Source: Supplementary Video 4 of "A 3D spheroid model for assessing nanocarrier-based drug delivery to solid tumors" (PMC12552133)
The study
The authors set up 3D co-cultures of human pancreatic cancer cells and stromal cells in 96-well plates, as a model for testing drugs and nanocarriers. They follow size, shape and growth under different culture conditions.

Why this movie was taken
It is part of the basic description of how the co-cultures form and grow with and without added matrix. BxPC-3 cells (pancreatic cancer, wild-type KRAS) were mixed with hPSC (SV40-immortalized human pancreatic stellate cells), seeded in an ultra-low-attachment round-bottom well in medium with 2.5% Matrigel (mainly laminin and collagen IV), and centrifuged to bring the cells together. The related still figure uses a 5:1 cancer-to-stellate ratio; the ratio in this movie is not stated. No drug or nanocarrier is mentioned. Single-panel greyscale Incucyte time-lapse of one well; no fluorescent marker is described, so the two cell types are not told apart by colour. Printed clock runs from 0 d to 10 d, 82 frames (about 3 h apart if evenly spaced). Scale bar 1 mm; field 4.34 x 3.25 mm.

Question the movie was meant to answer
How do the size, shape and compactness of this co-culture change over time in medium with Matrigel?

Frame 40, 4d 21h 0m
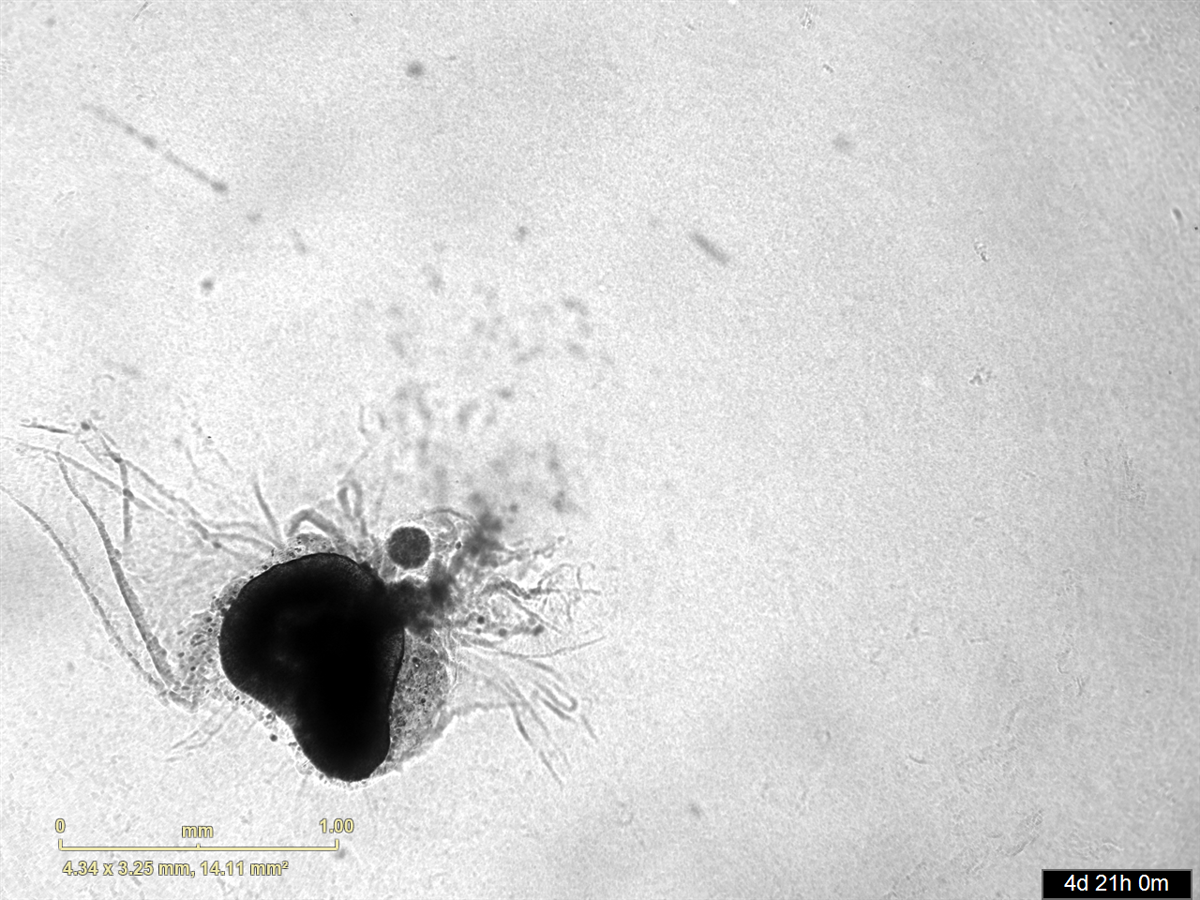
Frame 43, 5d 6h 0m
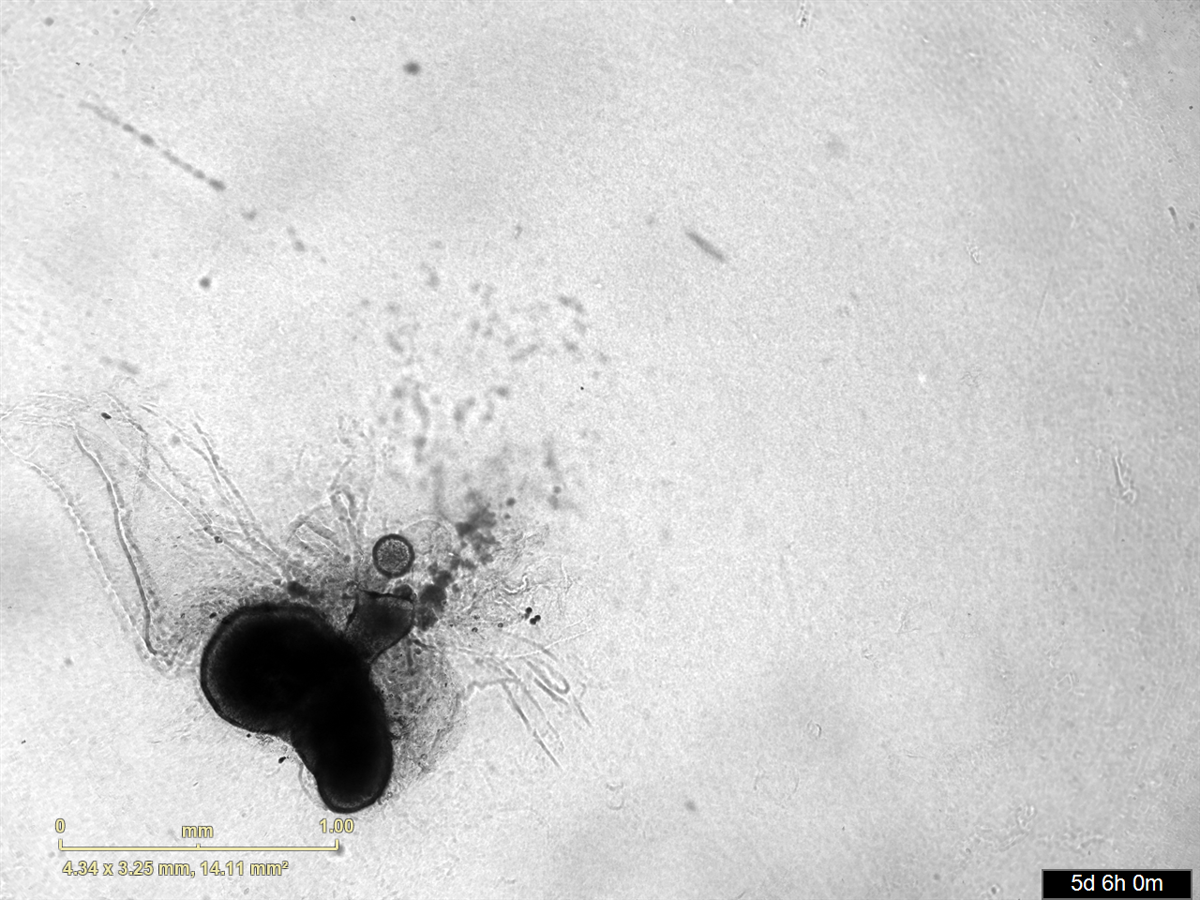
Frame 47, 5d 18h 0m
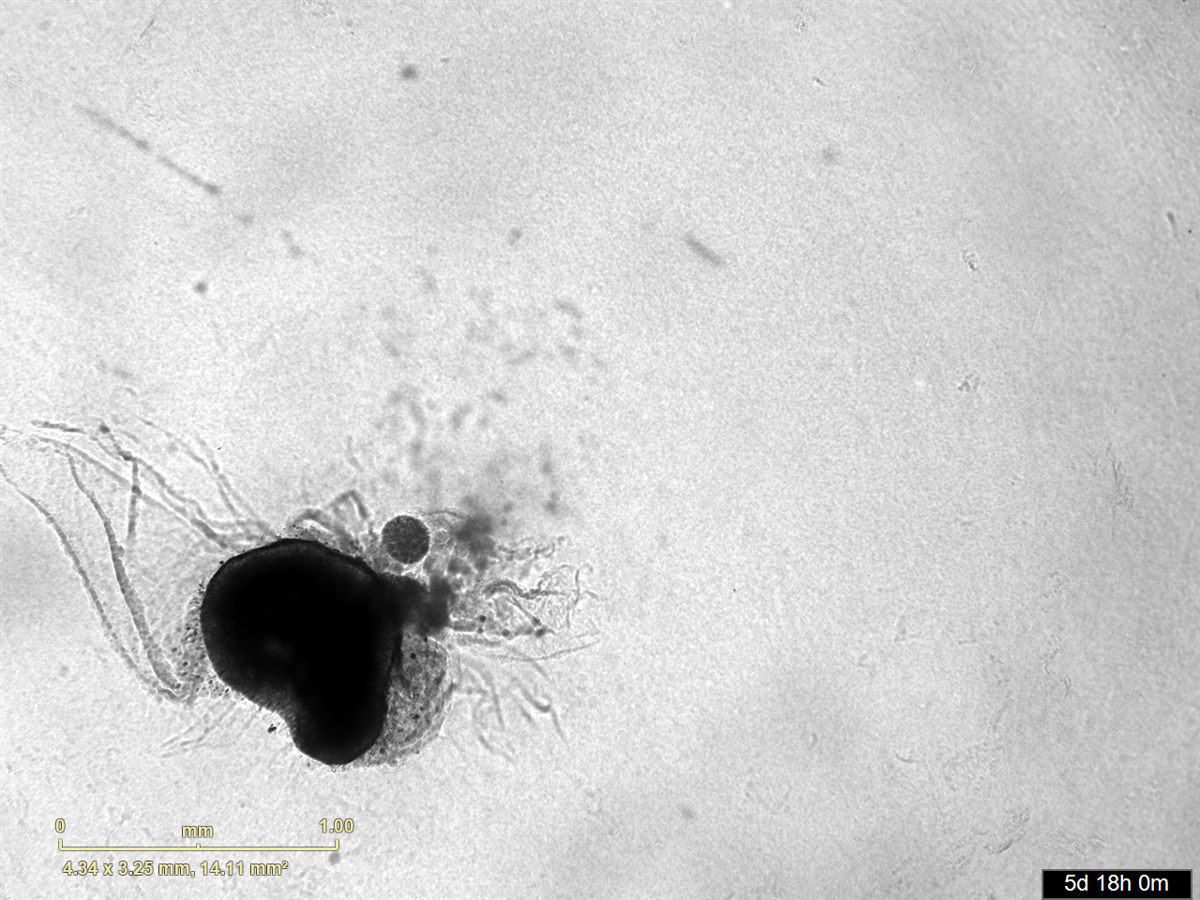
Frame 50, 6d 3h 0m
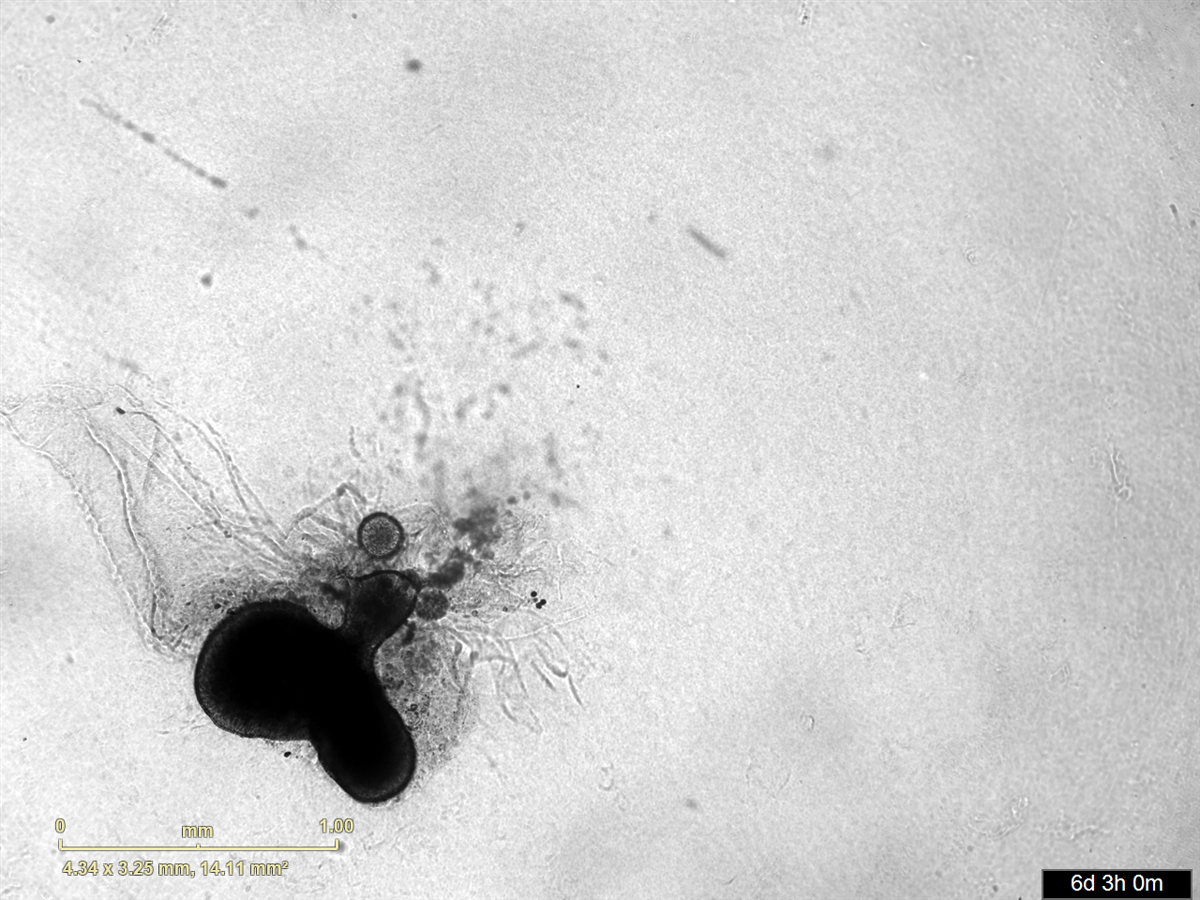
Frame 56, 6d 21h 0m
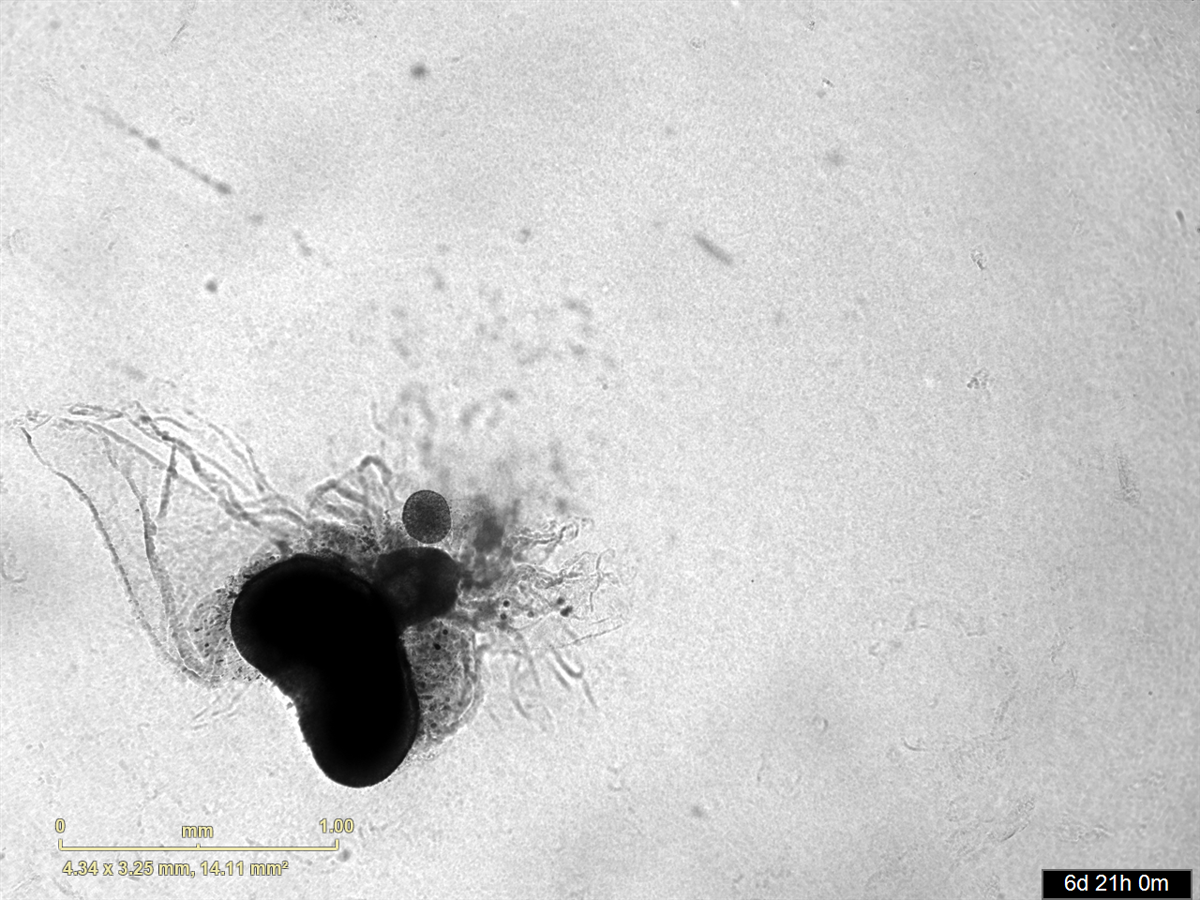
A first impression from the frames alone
Whole microtissue seesaws repeatedly between matrix tethers for about six days. After drift correction the frames show the opaque body travelling about 0.1-0.25 mm back and forth. Low points fall near 4d 9h, 5d 9h, 6d 6h, 7d 18h and 9d 3h, and the dish fibres stay put. The interval goes from about one day to nearer a day and a half. Cells that contract and then yield (a load, slip, reload cycle) on an elastic matrix are a plausible driver, but this is inference. One-way compaction would not predict reversals. Handling is a serious alternative: the first swings are about a day apart, a loose fibre vanishes at 3d 18h-3d 21h and new specks arrive at 5d 12h. Focus also changes between frames, so part of the travel may be in height.

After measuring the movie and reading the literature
Tethered tumour aggregate rocks back and forth daily
In the one well filmed, a clump of pancreatic cancer and stellate cells lying among matrix strands swung back and forth nine times by about 0.1-0.2 mm, roughly once a day and later every day and a half, but whether the cells or daily handling set the rhythm is untested.

What is untested comes first: there is no replicate of this condition, no handling log, no height information and no inhibitor, so the cause of this motion cannot be settled from the movie.

The motion itself is real. Measured against a fixed fibre, the dark BxPC-3/stellate aggregate in this one well makes nine swings of 89-211 um between ten turning points, frames 32 to 74, and 5 of 5 low points match the first reader's times. Threshold, focus and stage drift do not explain it. Steps persist in direction (r=0.56), so it is smooth. The interval is near 24 h at first and 37 h later, though each half holds only two or three cycles. The lobes also change relative prominence, so part of the travel is tilt or change of shape.

Active rocking by the tissue is my best guess. Reversals are approached gradually, and the adjoining nodule moves with the body at about a third of its amplitude, also in frames with little focus change. A probable plate neighbour, PANC-1 without matrix, has 11 um residual motion in frames 30-54 against 42 um here. PANC-1 with Matrigel does not rock, so matrix alone is not sufficient. The contrast cannot separate cell line, matrix and lobed shape.

Handling remains a serious rival. Four of five high points lie within a frame of disturbances at 32, 40, 48 and 56, and twice the first step after the disturbance is the reversal. The neighbour was thrown about 300 um at frame 56, and its small residual motion has a weak 27 h peak; I did not test its phase. Against this, the body climbs for 9-15 h before those events, contrast spikes also fall off the daily schedule, and cycling continues at 33-36 h after frame 57 with no spike flagged in this well. Handling may time a motion it does not power. Passive rolling and aliasing by 3 h sampling are less likely but open.

The proposed load-slip-reload cycle is not supported: waves are fairly symmetric, and the strands tend to move against the body, weakly once focus changes are removed.

The paper reports only irregular, variable shapes; Fig 2 and Figs S1-S3 contain no motion record. Hour-scale back-and-forth motion is known in mammary organoids and half-hour force oscillations in fibroblast spheroids. Only the daily, whole-body scale is left as new, in one well. Tracking the authors' replicate Incucyte wells against the handling log would decide.

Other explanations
1. Daily handling or incubator opening drives or times the motion: about 35%. For: this well and PANC-1 without Matrigel share zero-lag stage jitter (x r=0.62, y 0.32) and contrast spikes at 18, 32 and 48, so they are probably on one plate; the neighbour is thrown about 300 um between frames 55 and 56. 4 of 5 high points (32, 39, 47, 56) fall within one frame of a disturbance at 32, 40, 48 or 56, and at 40 and 48 the first step after the disturbance is exactly the reversal. The neighbour's residual motion in frames 30-54 has its own best period of 27 h (power 0.42, step autocorrelation 0.54), small but possibly a shared daily drive. Against: the coincidence was noticed after the fact; contrast spikes also occur off this schedule (14, 27, 44 here; 23, 31, 45 in the neighbour), frame 40 is not flagged in the neighbour and 56 is not flagged here. The known kick is one jump then slow recovery, while here the body rises for 9-15 h before each of these four events. No contrast spike is flagged in this well after 48, yet two further low points and one high point follow frame 57 at 33-36 h spacing. 
2. Passive rolling or sliding as growth shifts the balance of a lobed body: about 12%. For: the neighbour slides back over many hours. Against: ten turning points need repeated reversal. 
3. Aliasing of a faster oscillation by 3 h sampling: about 5%; not testable here. 
4. Focus, drift or segmentation artefact: under 3%. 
5. One-way continuous rotation: not supported; the x-y loop changes sense.

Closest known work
Nearest opened: PMC8115695: human mammary organoid branches in collagen; bead displacements toward the branch and relaxations with hour-scale periods, collective back-and-forth cell migration. Same: multicellular tissue moving back and forth against matrix. Differs: embedded branches, hours not a day, no whole-body rocking of 0.1-0.2 mm in the passages read. 
PMC13738475 (opened; only title, authors and abstract available): fibroblast spheroids in collagen, collective force oscillations about every 30 min. Differs: about 50-fold faster, force rather than whole-body travel. 
PMC7892880 (opened): stromal spheroids migrate directionally and remodel collagen, not seen in their co-culture; no oscillation in the passages read. 
PMC13248798 and PMC9445099: not opened, abstracts only; revolving cell-microgel assembly and branching pancreatic cancer organoids. 
Left as new: only the daily timescale and whole-body size of the motion, in one well. Seven searches returned nothing matching, which is not proof of absence.

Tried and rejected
Stage drift, focus and threshold artefact: rejected. First tracking script failed on an undefined variable. One-way rotation: rejected, loop sense changes. Strand counter-motion as proof of traction: dropped. The small-dash registration was unreliable in early frames and not used. BxPC-3 without Matrigel: centroid hops with debris (22 um residual, step autocorrelation -0.35 and -0.41, no clear period), so it is a weak negative. Its first-pass trace and that of the PANC-1 neighbour also contain segmentation or handling jumps. PANC-1 with Matrigel in frames 57-81 has a weak 26.5 h peak (power 0.46, step autocorrelation 0.83) but only 2.7 um residual. Step-by-step body correlations with this well were -0.21, 0.02 and 0.08. Lobe radii fail in most frames before 49. The 5d 12h speck arrival was not tracked separately.

